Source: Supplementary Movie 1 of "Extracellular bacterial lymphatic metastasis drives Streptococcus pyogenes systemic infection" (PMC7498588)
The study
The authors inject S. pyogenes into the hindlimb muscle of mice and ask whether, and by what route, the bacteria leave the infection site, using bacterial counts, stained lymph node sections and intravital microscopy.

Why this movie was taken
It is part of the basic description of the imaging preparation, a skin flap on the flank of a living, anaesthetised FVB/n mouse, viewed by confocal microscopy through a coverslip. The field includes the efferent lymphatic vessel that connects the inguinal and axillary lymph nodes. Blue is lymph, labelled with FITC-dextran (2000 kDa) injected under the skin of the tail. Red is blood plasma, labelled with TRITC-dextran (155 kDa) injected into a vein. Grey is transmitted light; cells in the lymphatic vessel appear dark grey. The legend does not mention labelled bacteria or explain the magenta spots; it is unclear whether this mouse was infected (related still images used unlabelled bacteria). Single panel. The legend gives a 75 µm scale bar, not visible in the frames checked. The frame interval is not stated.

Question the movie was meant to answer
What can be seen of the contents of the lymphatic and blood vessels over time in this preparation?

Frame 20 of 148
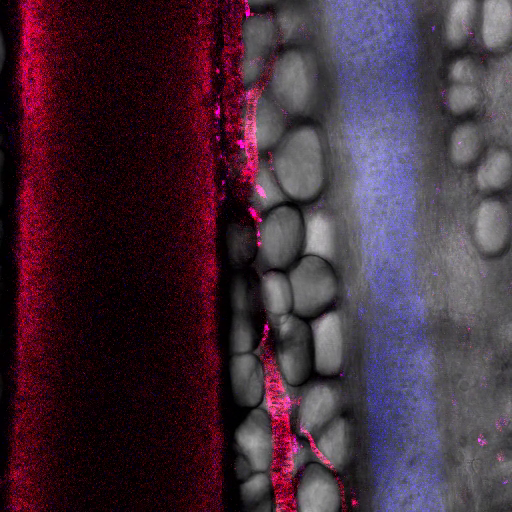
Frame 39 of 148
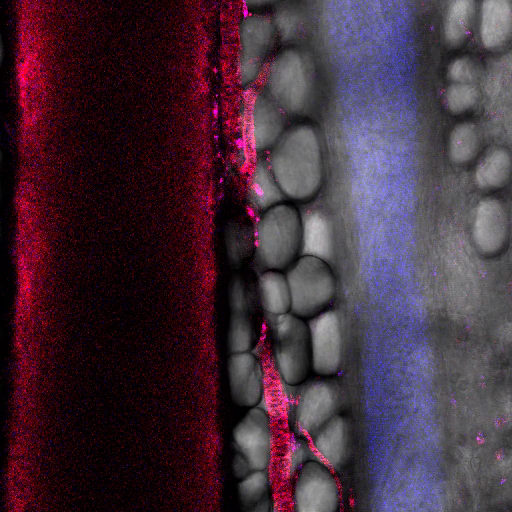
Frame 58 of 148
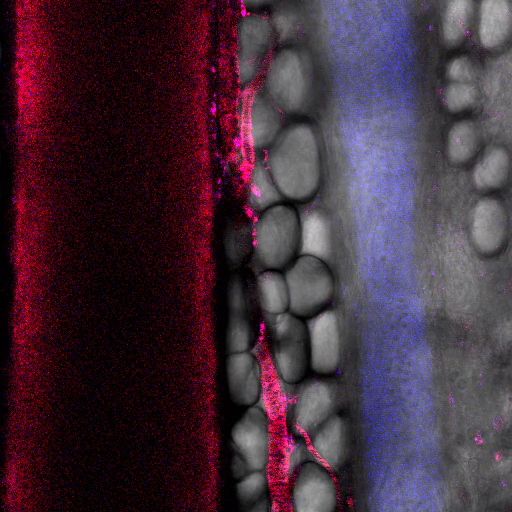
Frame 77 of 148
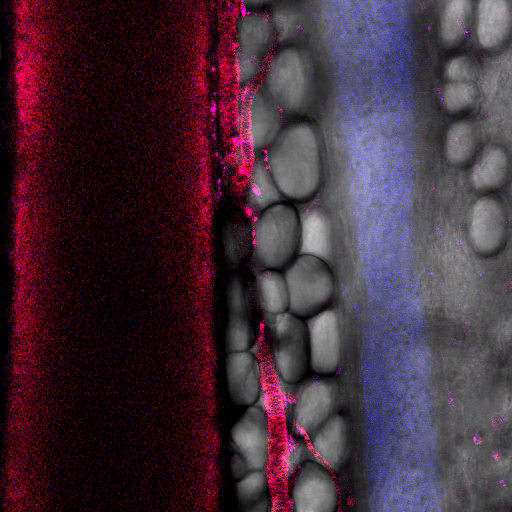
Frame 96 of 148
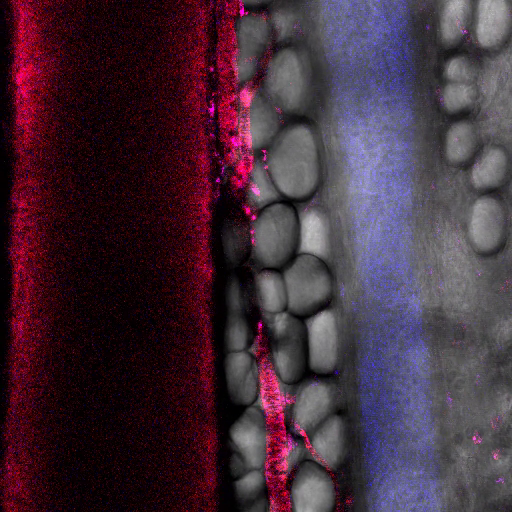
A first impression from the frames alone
Lymph surges may follow a steady clock of about 53 frames, broken by one early strong beat. By the earlier frame-by-frame notes, cells become too fast to follow at about frames 12, 65 and 118, and brief reversals begin at 37 and 90. The surge onsets are 53 frames apart, the reversals are 53 apart, and each reversal comes about 25 frames after its surge began. This holds even though only the middle surge came with a strong squeeze in this segment. The second strong contraction (138 to 140) comes only about 20 frames after the 118 surge, while its cells are still slowing, so it looks premature. The two local contractions are about 74 frames apart. Inference: a regular pump elsewhere may set the flow rhythm, while this segment fires on some beats and also early. With three onsets and two reversals, the regularity could be chance, and the onsets are only good to a frame or two.

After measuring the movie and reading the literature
Lymph surges are real but not clock-like
In this one mouse vessel lymph moves in abrupt forward surges with two brief backward slips, but only two of the three measured gaps between surges match, so the movie does not show a steady beat.

The claim needs a longer record, real time, neighbouring segments and a second animal. None exists here, so the cause of the rhythm is untested. What can be tested is whether this record is regular.

The events are real. Dark cells in the lymph can be followed for most of the movie. Forward flow becomes too fast to follow at about frames 12, 64 and 119, and cells step backward at 37>38 (3.0 px) and 90>91 (3.7 px), in all four quarters of the vessel and far above chance. The two reversals are 53 frames apart.

The spacing is not steady. The squeeze at 137-140 is followed by a fourth surge, about 19 frames after the third: six of seven later frame pairs beat chance and all six point forward. During the squeeze itself the correlation peak sits at zero, so flow then is not shown. So two of three measured intervals are long and one is short. The movie also opens with cells slowing from 5.2 to 1.6 px/frame and a narrow lumen refilling. That implies a fifth surge about 18-27 frames before the one at 12; this is inferred, and width and speed give different dates, but both fall far short of 53. The middle surge starts at frame 60, not 65, giving gaps of 48 and 58-59 by first speed change. The exact 53 and 53 depends on defining onset as loss of tracking.

Local wall motion is graded: 6.6% and 7.6% narrowing at the strong beats, 3.0% at 118, none clear at 12. At 118>119 the two halves of the column move apart, which fits some local squeezing (inference). Flow and local contraction are thus only partly coupled.

In favour of the first reader, the two uninterrupted cycles look alike and the reversals match exactly. But reversals follow only two of four seen surges, a third backward step precedes the 118 surge, and one reversal interval is no test. Tissue jumps accompany the strong squeezes, and small ones near 23 and 96 have no surge, so movement does not explain the flow.

Movies 2 and 3 cannot time a period. The paper, Fig. 2, Supplementary Fig. 3 and the legends report no pulse timing. Pulsed mouse lymph flow with occasional backflow, imperfectly matched to contraction, is already described (PMC4932526), as is valve and contraction behaviour in this flank vessel (PMC4785392). Verdict: real surges and slips, ordinary uneven pumping in one vessel, no support for a steady clock or a premature beat.

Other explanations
1. A steady rhythm elsewhere at about 53 frames plus extra local beats (first reader). For: 2 of 3 measured intervals and the one reversal interval fit. Against: the opening decay requires a second extra beat; middle surge starts at 60; 118 has a local squeeze component. The reversal due at about 143 is hidden by the strong beat, so it is no test. Not excluded; about 10%.
2. Strong local beats as the clock (about frame 0, 65, 138) with weaker beats between. For: narrow, refilling lumen at frame 1; squeezes 73 apart. Against: first squeeze not seen, one measured interval only, and flow at frame 1 is slower than just after the squeeze at 65-67; about 7%.
3. Movement or breathing. For: tissue right of the vessel jumps a few px at 64-66 and 137-140, and small sideways jumps occur near 23 and 96. Against: those at 23 and 96 have no surge, tissue is nearly still at 12, 37, 60, 90 and 118, and motion is measured after registration; about 3%. Isoflurane, given when required, could alter timing; when is unknown.
4. Tracking artefact: affects speeds in the gaps, not the reversals (0.44-0.47 against a chance limit of 0.118) or the existence of gaps.

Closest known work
Nearest: PMC4932526 (opened), Doppler OCT in mouse popliteal afferent lymphatics. Same: pulsed flow (mean interval 19.8 s), brief backflow after or between pulses in 5 of 37 recordings, and the remark that contraction and flow intervals may not agree; it cites Kwon et al., 5-85 s intervals in the axillary lymphatic (not found by search; not opened). Differs: another vessel, calibrated time, far more recordings.
PMC4785392 (opened in passages): exposed mouse flank vessel from the inguinal node; about 6.5 contractions/min; valves open as the upstream segment contracts and close shortly after the downstream one does. Differs: no cell-velocity trace in the passages read.
PMC7600536 (opened in passages): contraction waves and pacemaking sites in mouse lymphatics; inguinal-axillary contractions called slower. Differs: wall motion, not flow.
PMC12148206: abstract only.
Left as new: only a trace of one unpublished-as-data vessel in uncalibrated units; no new principle.

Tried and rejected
Whole-lumen correlation for exact peak speed: most pairs in 65-73 and 119-123 are at or near chance, so no peak speeds are given. Cell elongation as calibrated speed: marks changes of state only. Gradient-based width: too noisy. Threshold width depends on blue brightness, which falls about 15% over the movie, so steps are safer than slow trends. Upper and lower halves converge at 63>64 and separate at 118>119: real above chance, but line-scan timing and two single pairs do not allow a wave direction. Absolute units impossible: no frame interval or visible scale bar. First registration call failed on a software argument.

